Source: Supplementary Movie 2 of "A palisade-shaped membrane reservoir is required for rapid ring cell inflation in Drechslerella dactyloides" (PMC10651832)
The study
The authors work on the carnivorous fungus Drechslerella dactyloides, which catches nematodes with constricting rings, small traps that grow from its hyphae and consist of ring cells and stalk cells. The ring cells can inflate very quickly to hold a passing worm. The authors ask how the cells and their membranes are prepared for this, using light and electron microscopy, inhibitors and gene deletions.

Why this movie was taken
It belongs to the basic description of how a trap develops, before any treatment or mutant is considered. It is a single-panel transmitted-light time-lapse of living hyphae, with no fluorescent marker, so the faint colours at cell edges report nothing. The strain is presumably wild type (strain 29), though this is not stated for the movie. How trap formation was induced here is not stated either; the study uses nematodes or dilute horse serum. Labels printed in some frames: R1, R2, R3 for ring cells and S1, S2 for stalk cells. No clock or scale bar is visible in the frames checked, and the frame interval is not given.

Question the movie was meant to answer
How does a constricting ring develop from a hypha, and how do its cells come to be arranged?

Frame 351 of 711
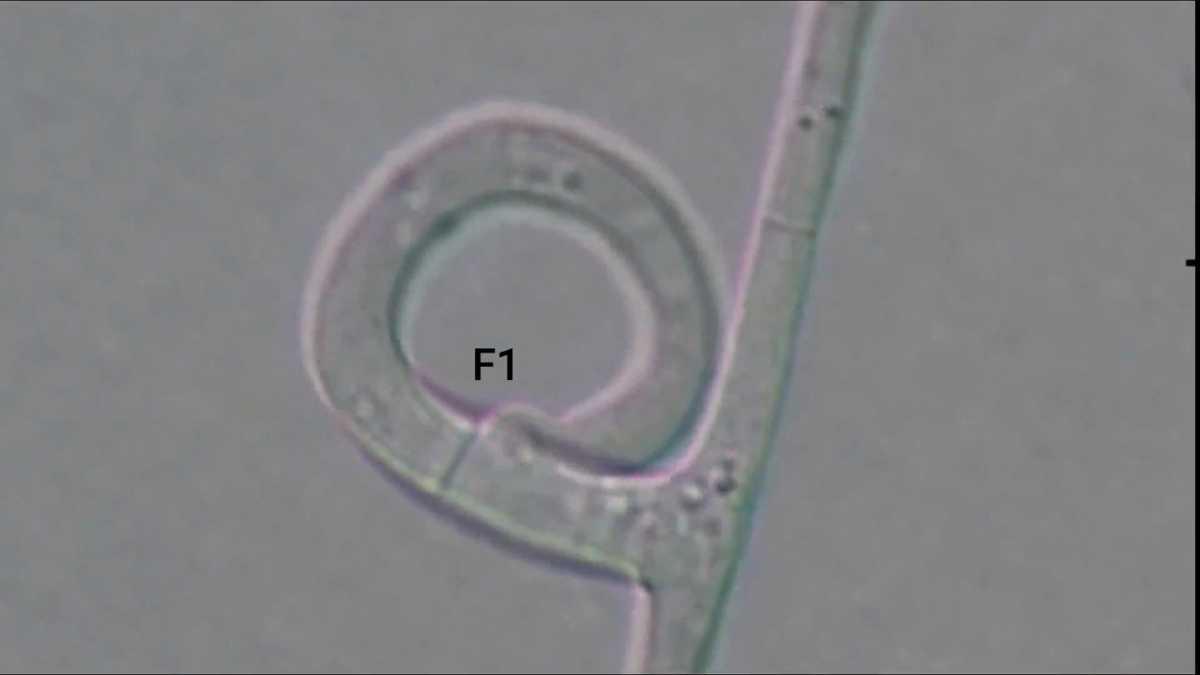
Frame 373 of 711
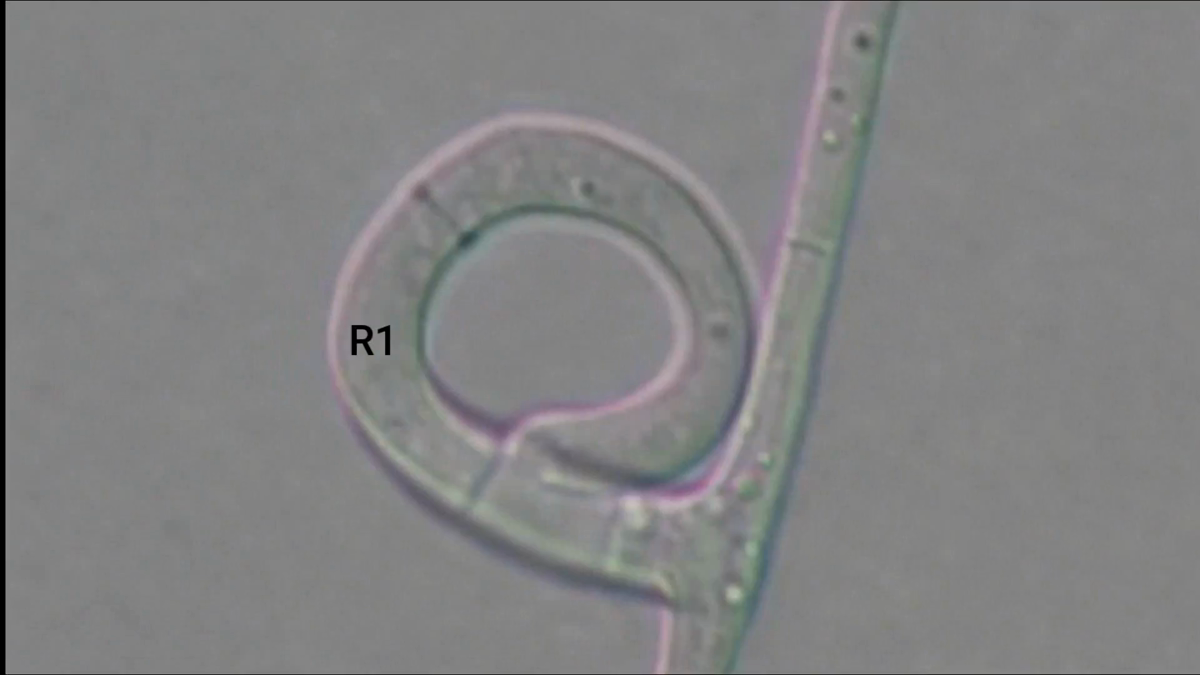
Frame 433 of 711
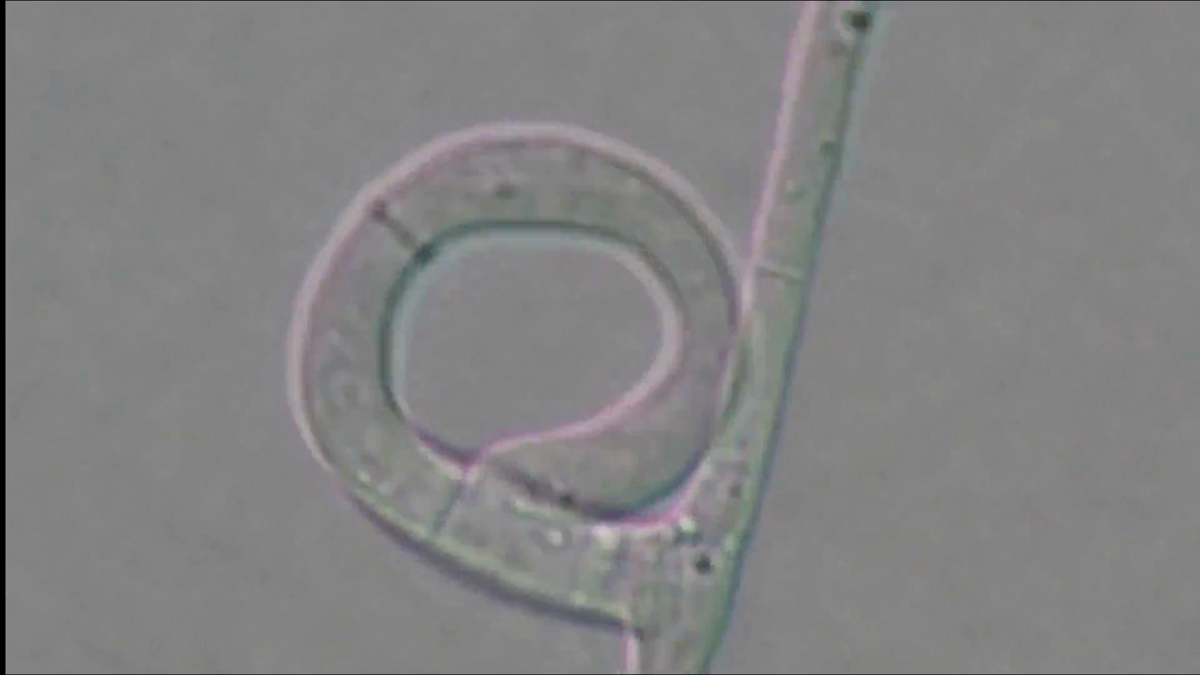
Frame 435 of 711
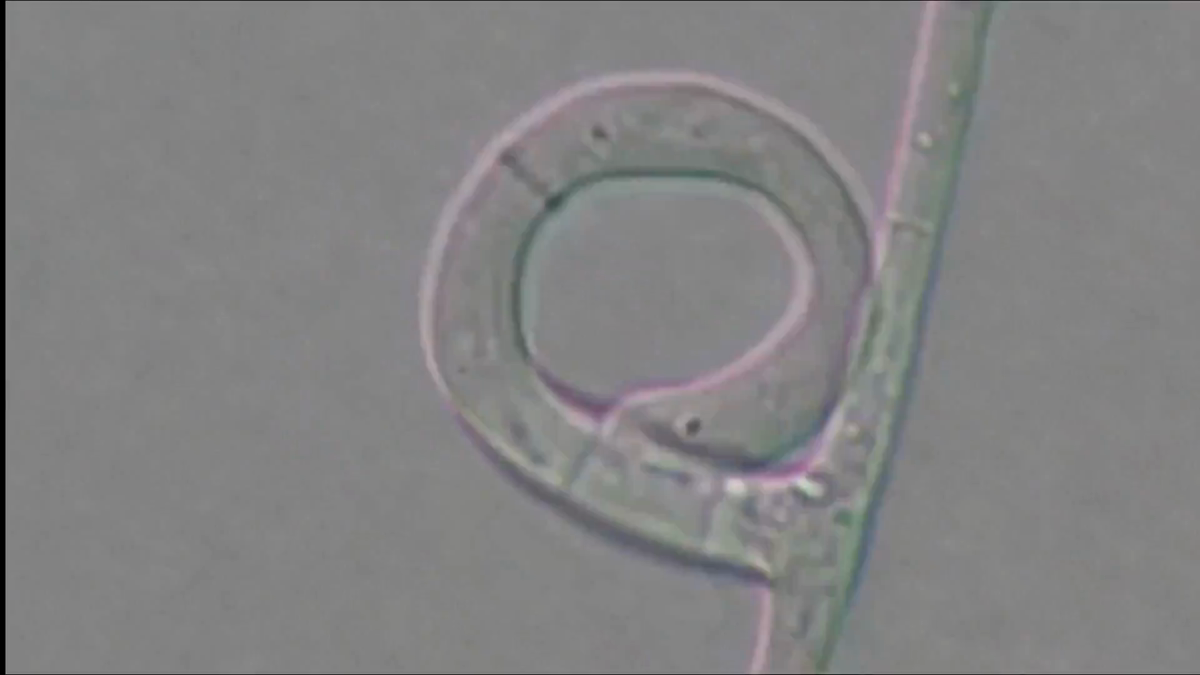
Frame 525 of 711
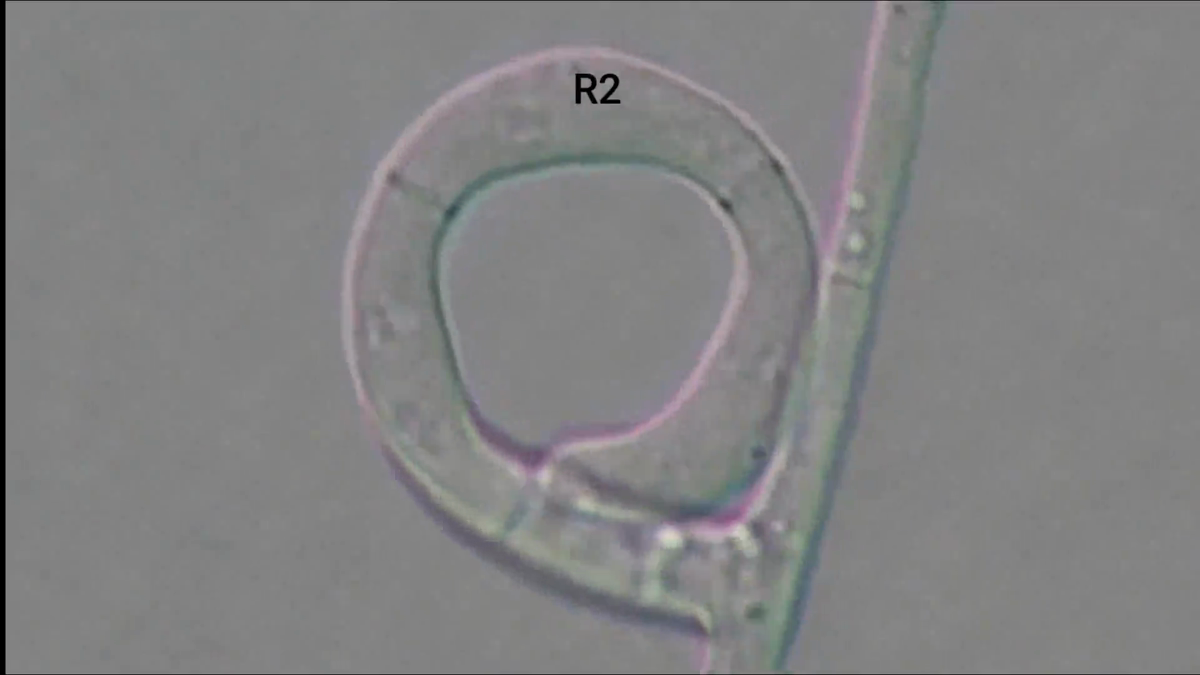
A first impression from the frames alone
R3 appears to exchange its early link with the stalk for a link with R1. Seen: the notch between tip and bud is lost by about 366. The neck beside the distal septum then shows no visible wall until about 500, after which a layer bridges it and persists. From about 660 the notch between R3 and R1 is replaced by a smooth neck, also without a visible wall, on R1's side of the septum. Inference: a transient fusion with the stalk is resealed and then replaced by a fusion within the ring. If both openings are real, R1 and R3 share cytoplasm at the end, which fits poorly with three separate ring cells unless a later septum forms. The background describes ring and stalk cells but no such exchange. Cytoplasmic continuity is never shown.

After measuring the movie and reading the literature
Trap tip joins stalk, then joins ring
In one filmed worm-trap of a fungus, the tip cell merges in outline with the stalk cell, a wall-like line later appears across that gap, and the tip then merges in outline with the first ring cell; whether cell contents ever mixed was not tested.

Not tested, and not testable here: whether cytoplasm was ever continuous at either join, and whether the later line is a new wall. Everything below is one ring in one movie (1 of 1); no other movie opened shows closure.

A constricting ring closes when its tip curls back to its own stalk. The paper states that tip cell R3 fuses with stalk cell S2 (F1) and then with ring cell R1 (F2), citing this movie. The joins and their order are therefore already reported. What is left is what happens between them.

In the pixels the first reader's sequence is there. S2 forms a bud beside its distal septum; the R3 tip meets it, and the dip between them disappears at about frames 353-361. In 35 crops from 353 to 489, R3's lower wall ends as a free tongue and no convincing line crosses the gap, although in some crops the septum itself is too faint to serve as a control. A pale arc is suspected at 501-509, convincing by 529-545, and clear from 561. At 641-657 a short line still joins the lumen edge to the septum top between R3 and R1; from 665 it is not seen and the two cells share a smooth edge.

The measurement is weak. Neck contrast rises from 5.8-8.0 to 14.3-15.1 grey levels, but ranges around frame 490 overlap, the septum reading falls when the neck overtakes it, the bright position wanders, and the tracker shifts near 497. The sequence rests on visual reading.

The interpretation is partly supported. TEM of immature rings shows a wall between R3 and S2 (Fig. 2b, 2f), and stained rings show a boundary. If F1 is a true fusion, as the authors say, that wall was made afterwards, which fits the arc. If F1 was only adhesion, the wall was always there, and the TEM fits equally well. I put resealing at 0.45 and adhesion at 0.43.

Lasting sharing between R1 and R3 is unlikely. Fig. 1b marks a septum at their junction, TEM shows separate profiles, and mature rings in Movie 3 inflate as three lobes. A brief opening at F2 is neither shown nor excluded.

In the passages read the paper does not discuss resealing or exchange of partners; several supplementary figures, including further TEM, were not viewed. Fusion-dependent closure is described for A. oligospora loops (PMC13679648), and hook-to-peg fusion for clamp connections (abstract only). Older ring microscopy was not reachable. Bleaching cytosolic GFP with a wall stain, before F1, between F1 and the arc, and after F2, would settle it.

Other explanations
(a) Adhesion only: outer walls merge at F1 but a thin wall always separates R3 from S2 and becomes visible as it thickens or comes into focus. For: TEM shows a wall there; the onset is gradual; focus varies; contrast before and after overlaps. Against: the neck looks blank in many crops in which the septum is visible; the authors call F1 a fusion. About 0.43.
(b) Focus or tracking artefact only. For: measured contrast is confounded near 497. Against: the line is seen by eye in raw crops through refocusing. About 0.08.
(c) The tip slides from the stalk onto R1 with no opening at either site. For: no transfer of contents was seen. Against: R3 does not move off the septum; the lumen edge between R1 and R3 rises instead. About 0.04.
For F2, a thin R1/R3 wall may simply be invisible at 665-711; this is plausible given the septum marked in Fig. 1b.

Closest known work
Nearest: PMC10651832 (source; opened): same two fusions, order and cells. What is left as new is only the wall-like line that appears across the R3/S2 gap between F1 and F2 in one ring, and its possible meaning.
PMC13679648 (opened, passages): in A. oligospora adhesive traps the loop closes by site-specific fusion to the vegetative hypha, giving a three-celled loop. Same: closure by fusion. Differs: trap type; no resealing or second fusion in the passages read.
PMC9769606 and PMC11596859 (opened, passages): D. dactyloides rings of three ring cells; no closure sequence in the passages read.
PMC10287680 (abstract only): Coprinopsis clamp cells fuse with a subapical peg. Same: hook tip meets a peg near a septum. Differs: a basidiomycete, one fusion.
Older light and electron microscopy of constricting rings was not found in the open collection, so absence in print is not established.

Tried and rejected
Automated septum tracking plus neck kymographs: the direction agrees, but ranges overlap, the bright position wanders, the control falls at 490-560, and the anchor shifts near 497 and after 640; not used as proof or for timing. Earlier tracking attempts drifted or failed. A dark granule near the neck at about 501-525 was considered as evidence of passage; it is seen only on the S2 side. Movie 3 was checked for an R1/R3 wall: separate lobes, but the corner is not resolved. Minutes are not given because the frame interval is unstated.

